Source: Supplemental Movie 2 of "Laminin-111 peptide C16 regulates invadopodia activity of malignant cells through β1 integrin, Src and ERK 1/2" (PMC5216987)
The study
The authors treat two human tumour cell lines, CAL27 (oral squamous cell carcinoma) and HT1080 (fibrosarcoma), with C16, a peptide from the laminin γ1 chain, and study invadopodia, actin-rich protrusions that can degrade extracellular matrix.

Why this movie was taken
It follows living HT1080 cells transfected with cortactin-GFP (green; cortactin is an invadopodia component) on Alexa 568-labelled gelatin (red; local loss of red, seen as dark spots, would report digestion). Top row: C16. Bottom row: C16SX, a scrambled control peptide. Both at 100 µg/ml. Left: overlay of green and red; right: gelatin channel alone, same field. Confocal Z sections were acquired every 15 min; the printed clock runs from 0 to about 11 h 15 min. Scale bars are in the overlay panels (bottom one reads 12 µm; the top one is hard to read, and the scales may differ). Any white arrows were added by the authors.

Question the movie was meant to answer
Does the gelatin under and around the cells change over time, when and where, and does this differ between the two peptides?

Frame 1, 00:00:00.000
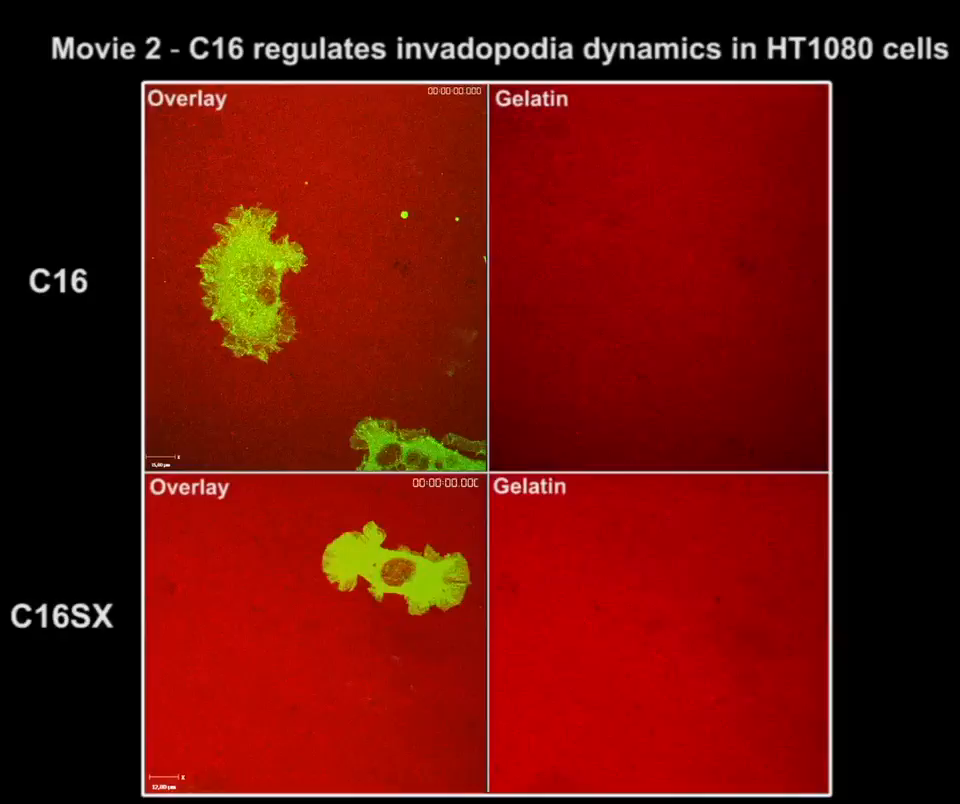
HT1080 fibrosarcoma cells sit on a thin layer of labelled gelatin that they can both grip and digest. Cortactin binds branched, Arp2/3-nucleated actin, so its GFP fusion marks two structures: the lamellipodia and ruffles that drive spreading, and the cores of invadopodia on the underside. In other work, invadopodia mature when they gather proteases, notably the membrane-bound MT1-MMP, which cut the matrix locally. Cortactin alone therefore does not prove digestion; lasting gelatin loss beneath the cell is the functional readout. The experiment asks whether the laminin peptide C16, probably acting through integrin signalling, changes that loss relative to its scrambled version.

At time zero the cells are already attached and spread. The central C16 cell has a scalloped, spiky margin rich in cortactin and fine puncta over its body, which could be invadopodia, vesicles or dorsal ruffles. The C16SX cell has broad, fan-shaped lobes at both ends of a cortactin-poor nucleus, but its signal is too saturated to resolve puncta. Neither gelatin layer shows a cell-shaped or punctate loss under the cells; the few faint dim patches probably reflect uneven coating. The C16 gelatin starts dimmer, so each layer must be judged against its own baseline.

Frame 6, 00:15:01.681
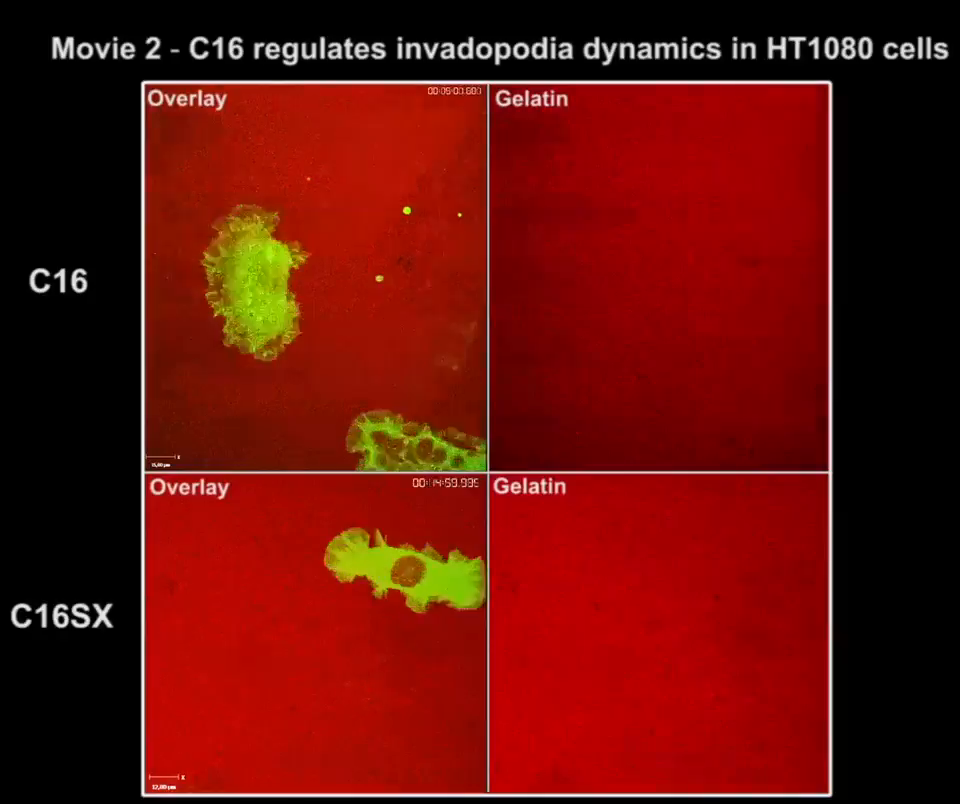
Over these 15 minutes the cells rebuild their edges and start moving, but they leave no detectable digestion. The C16SX cell is polarising: its leading lobe pushes several micrometres outward and reaches the edge of the field, and its nucleus follows, while the opposite lobe narrows but stays anchored. That is what Arp2/3-driven protrusion with actomyosin pulling the cell body forward would produce.

The main C16 cell stays in place. Its spiky, cortactin-rich rim partly gives way to thinner, rounder lamellae, especially at its two ends, and its neighbour fans out a new lamella. Cortactin is therefore turning over within minutes at the margins. The puncta noted earlier are harder to separate as the cell body brightens and the nucleus blurs, perhaps through thickening or a focus shift, so they cannot be tracked as invadopodia.

Neither gelatin layer gains a dark spot under or beside a cell. The C16 layer brightens across the field, cell-free areas included, so this is probably optical. Any invadopodia present have not yet removed measurable matrix.

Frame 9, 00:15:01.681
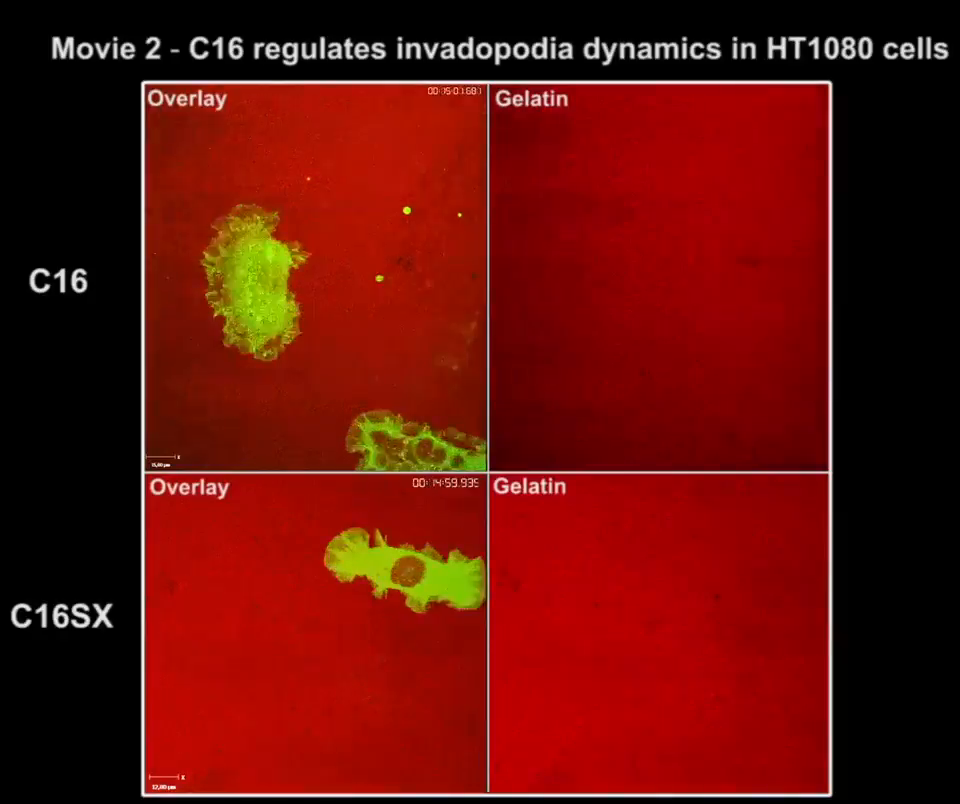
No biological time passes here: the clock stays at 15 minutes in both rows, so these cells are at the same moment as before and nothing new can be said about migration, cortactin turnover or digestion.

The repeated moment does limit one reading. Fine detail in the main C16 cell is still softened by the video, with blurred cortactin over the body and only some puncta resolved, so the apparent loss of puncta and some of the rim's smoothing since time zero may be blur rather than cell thickening or remodelling. The thin, rounded lamellae at the two ends remain. The puncta are only candidate invadopodia, since vesicles or dorsal ruffles could look the same.

The gelatin under both cells is still continuous, with no dark spots matching cortactin. The faint dark smudge in the C16 layer lies in cell-free matrix and was already present, which fits a coating irregularity better than proteolysis by these cells. Neither peptide condition yet shows measurable matrix loss.

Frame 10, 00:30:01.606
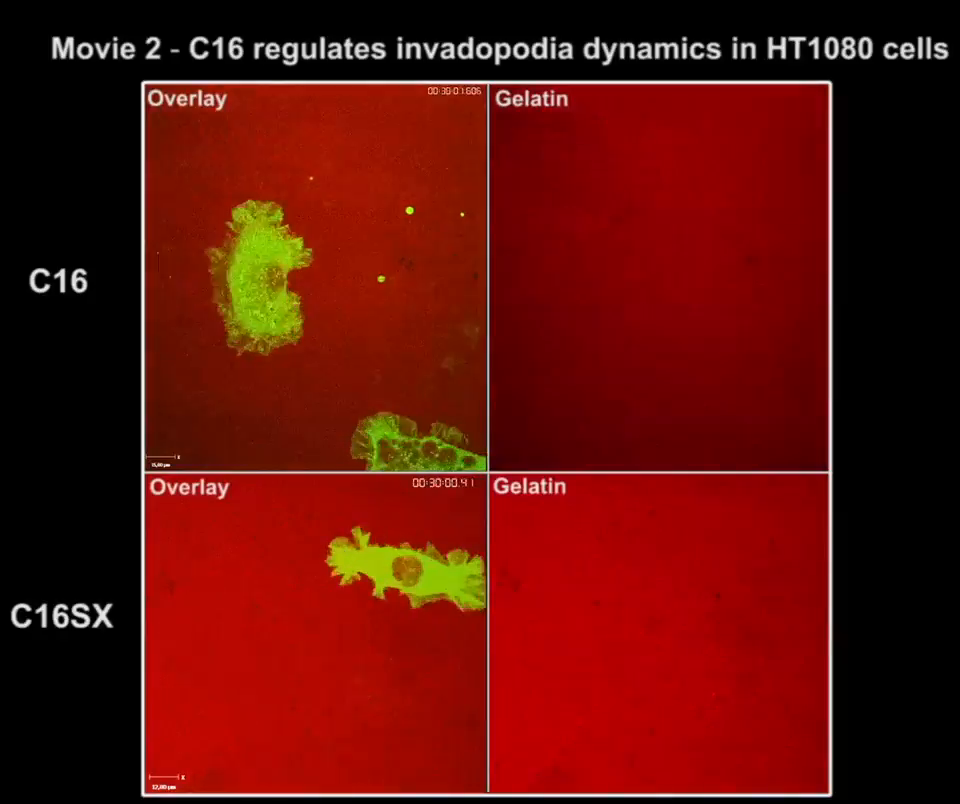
Both cells spend this interval reorganising their edges rather than travelling. The main C16 cell deepens a notch on one flank, next to what is probably its nucleus, while the opposite flank flattens into a thin, cortactin-poor lamella and ruffles persist at both ends. Protrusion there and actomyosin contraction along the notch could explain this. Its slight displacement matches that of the nearby debris, so it is stage drift, not migration. The neighbouring cell raises a fresh ruffle beside its round, cortactin-free compartments, possibly vacuoles.

The C16SX cell breaks its broad trailing fan into narrower, ragged projections, probably partial retraction. Its nucleus barely moves, so the earlier advance has paused and my reading of sustained polarised migration was premature.

The C16 gelatin dims across the whole field, reversing its earlier brightening, which favours an optical cause over proteolysis. The faint speck near the C16SX margin was already present and resembles others in cell-free matrix. Neither condition shows digestion yet.

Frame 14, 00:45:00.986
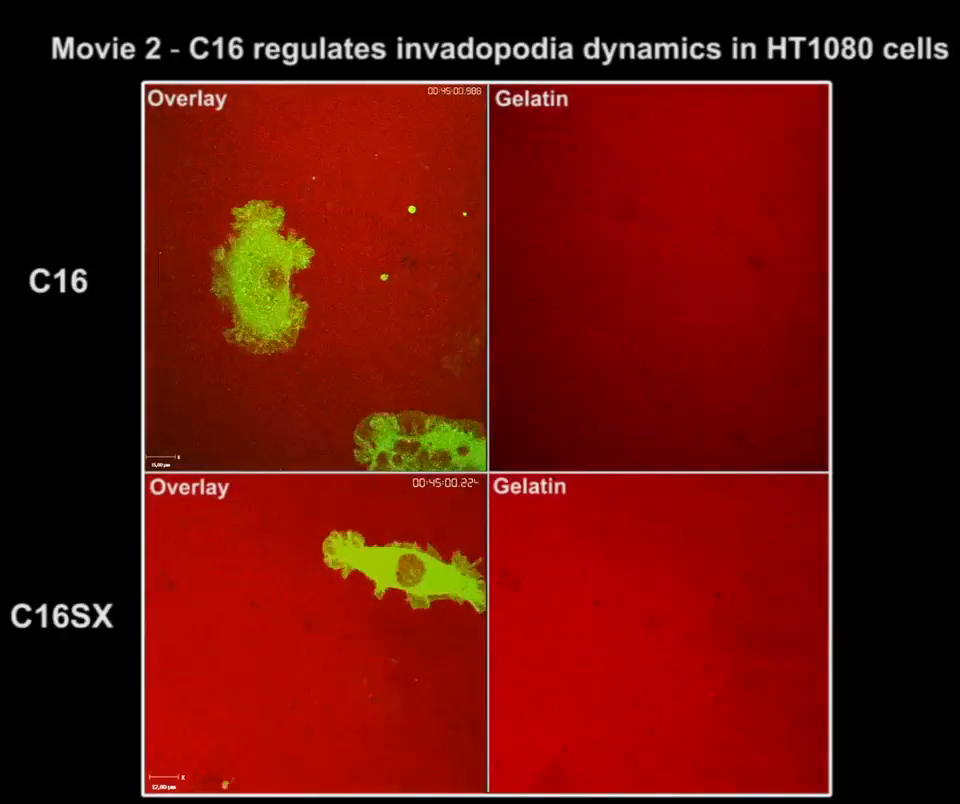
The cells keep rebuilding their cortactin-rich edges, with only small net movement. In the C16 field, the neighbouring cell joins its separate ruffles into a broad, scalloped lamella, and cortactin now fills more of the area around its round compartments; Arp2/3-driven spreading probably explains this, though a focus change could add to the brightening. The main cell's notch becomes shallower as its flanks ruffle and its lower end forms curved folds, so last interval's indentation was a passing contour change, not the start of a lasting rear. Its small displacement again matches the debris.

The C16SX cell gathers its ragged trailing projections into a rounded, ruffled lobe that extends slightly outward, while its nucleus shifts only a micrometre or two the other way, so the cell stretches rather than commits to one direction.

A very faint dim patch may lie beneath the C16 neighbour, but the gelatin signal also rises across that field and could have unmasked uneven coating. Unless it persists or deepens, it is not evidence of digestion; no clear loss appears under the C16SX cell.

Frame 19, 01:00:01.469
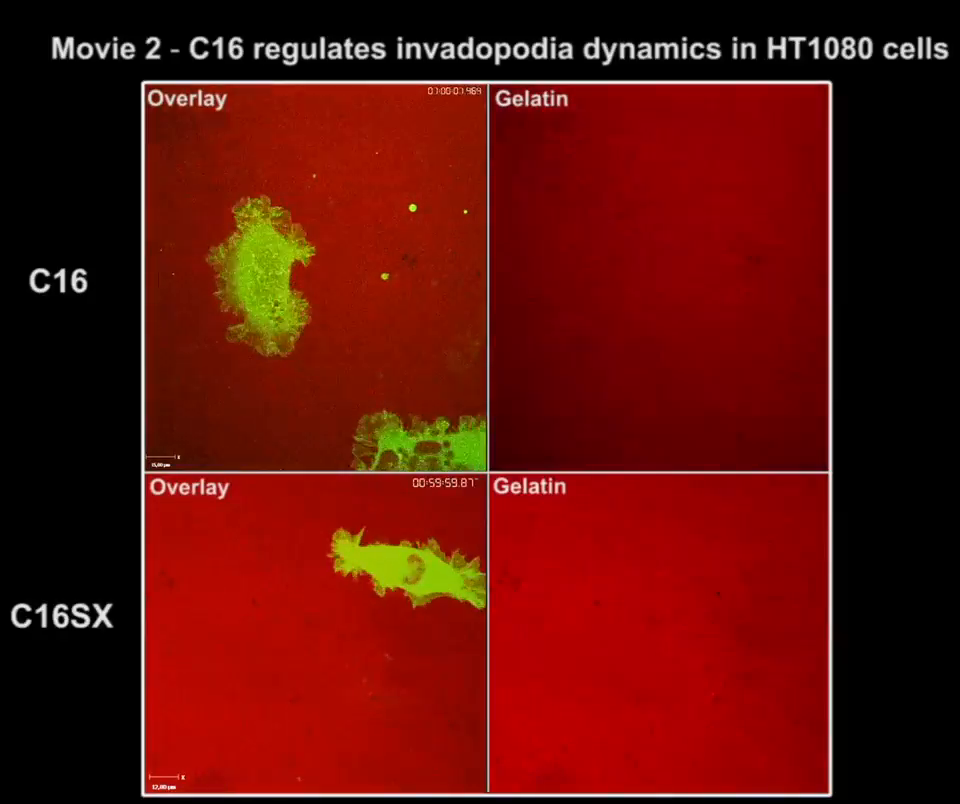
The cells keep cycling through protrusion and withdrawal without digesting visible gelatin. In the main C16 cell, the ends and the flank opposite the notch spread into wider, thinner, pleated ruffles, with cortactin along the folds and edges, as expected when Arp2/3 branching is renewed at the margin. Small round cortactin-free spots now stand out toward its lower end; these are probably vesicles or vacuoles, since the gelatin beneath them is intact. The notch persists and the cell body stays put. The neighbour's lamella breaks back into separate ruffles with gaps between them, so that spreading was short-lived.

The C16SX cell draws its rounded trailing lobe in by roughly 3 µm, leaving a narrower, spiky end. Cortactin signal now partly covers the nucleus, perhaps from overlying cytoplasm or a focal change.

The faint dim patch under the C16 neighbour has not deepened and is no longer distinct, which argues against digestion. The specks in the C16SX gelatin are unchanged. At one hour, the peptides show no measurable difference in matrix loss.

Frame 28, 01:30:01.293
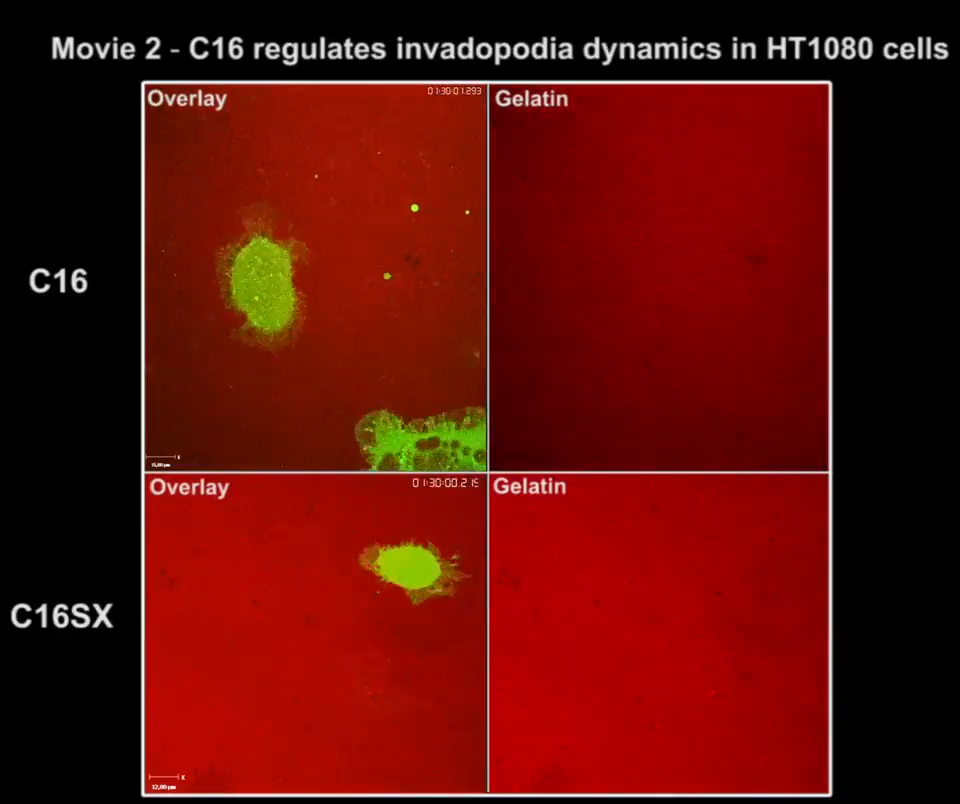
Both followed cells contract sharply into compact bodies, a break from the edge cycling of the first hour. The C16SX cell goes first: by 1:15 it has pulled in both ends and become a spindle with short spikes, and by 1:30 its body is an oval about 25 µm long with a ragged fringe. The main C16 cell is still spread and notched at 1:15, then condenses into a dense oval, leaving a faint, cortactin-poor skirt over much of its former outline. The skirt is probably thin lamella or retraction fibres still anchored by adhesions.

Actomyosin contraction with adhesion release could explain this, perhaps as early mitotic rounding, since no nuclear outline is visible; stress or partial detachment is also possible. The C16 neighbour stays spread and rebuilds its scalloped lamella, so a focus change alone is unlikely.

Retraction uncovers gelatin the cells had occupied, and it looks intact in both conditions. The darker C16 patch is the old cell-free one, so there is still no visible digestion.

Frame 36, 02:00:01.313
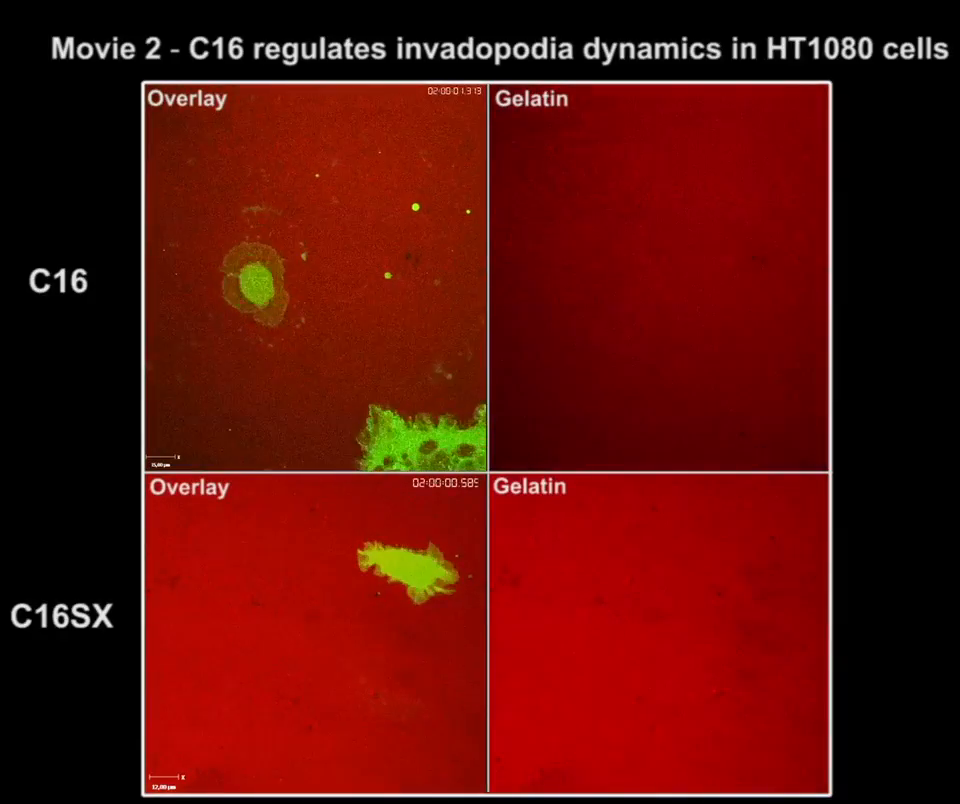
The two peptide-treated cells now diverge in shape: the C16SX cell spreads again, while the main C16 cell keeps shrinking its dense body. The C16SX cell is still compact at 1:45. By 2:00 its cortactin-rich body has stretched toward both ends, with short ragged lobes, probably through renewed Arp2/3-driven protrusion. It re-spreads within a single outline but still shows no nucleus, so mitotic rounding remains possible.

The C16 cell loses most of its faint skirt by 1:45, leaving cortactin-positive scraps at its old margin, probably retraction fibres or membrane torn off at adhesions that did not release. By 2:00 a smaller dense core sits inside a smooth, cortactin-poor ring, which could be fresh lamella starting to re-spread, or a lower optical section through a rounded cell. The neighbour's rounded lamella collapses into a ragged edge.

The gelatin in the vacated C16 footprint remains intact, and the thick, rounded bodies cast no measurable dimming on the matrix beneath them. Faint mottling near the C16SX cell extends into cell-free matrix, so it does not yet show digestion.

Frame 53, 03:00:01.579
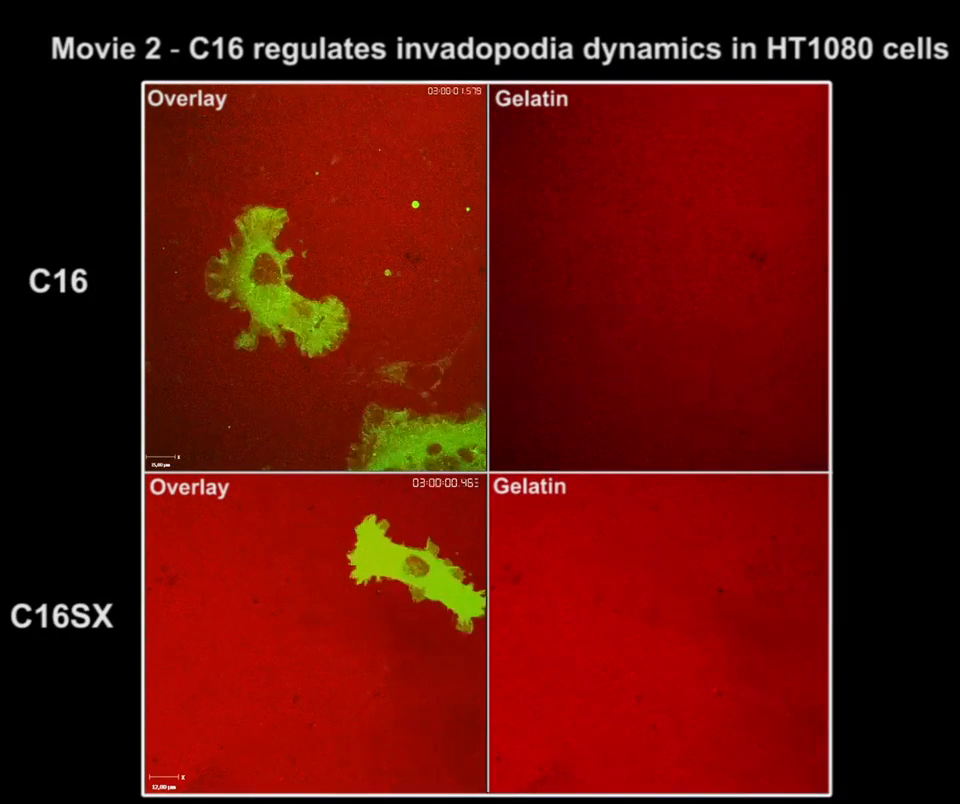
The main C16 cell has probably divided, which makes mitotic rounding the best explanation for its earlier contraction. At 2:15 a small cortactin-positive body lies apart from a larger spread one. Both then fan out with spiky ruffles and touch by 2:30, and by 2:45 each shows a cortactin-poor oval, probably a re-formed nucleus. Two daughters re-adhering would give this sequence, though the furrow fell between frames and a second cell landing beside the first is not excluded. By 3:00 they overlap so closely that they resemble one bent cell.

The C16SX cell stretches from about 40 to at least 60 µm, mostly after 2:30, with lobes at both ends. Its nucleus reappears gradually from 2:15 and at 2:45–3:00 covers only 60–75 µm², about half its size before the contraction. That fits a young daughter nucleus, so this cell may also have divided, although no second nucleus is visible. A very dim cell on the otherwise empty C16SX matrix disappears by 3:00. Near the C16 neighbour, a faint branched structure appears, probably a dimly expressing cell or thin extensions.

Renewed adhesion has not yet brought visible digestion: neither gelatin layer loses signal in the shape of a cell or its puncta.

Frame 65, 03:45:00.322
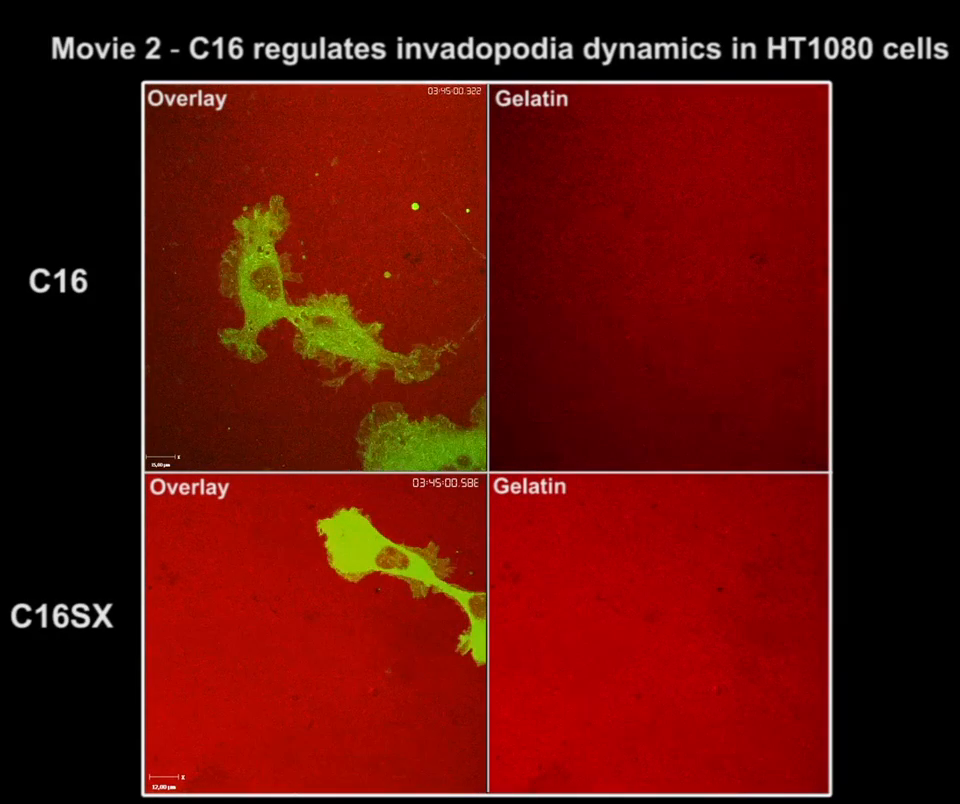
Cells in both conditions now look like pairs of daughters pulling apart. In the C16 pair, the bent outline resolves into two bodies, each with a cortactin-poor nucleus, joined by a thin neck, which strengthens the division reading. From 3:15 the lower daughter sends a ruffled lamella away from its sister, probably by Arp2/3-driven protrusion, while the faint branched structure retreats toward the field edge.

The C16SX cell thins at one side of its nucleus from 3:15, and by 3:30 a second nucleus-like oval appears beyond the strand, at the field edge. The near body and its nucleus then sit about 10 µm farther from that end than at 3:00. The near nucleus also regrows from about 60 to 95 µm², as nuclei do after mitosis in other cells, so division is the better explanation for the earlier rounding. A neighbour entering from the field edge is still possible, because the second nucleus was never seen inside the original outline.

The C16 gelatin shows no overall change beyond small fluctuations, and faint specks near the upper daughter are too weak to call digestion. The C16SX specks are unchanged, so no peptide difference is evident.

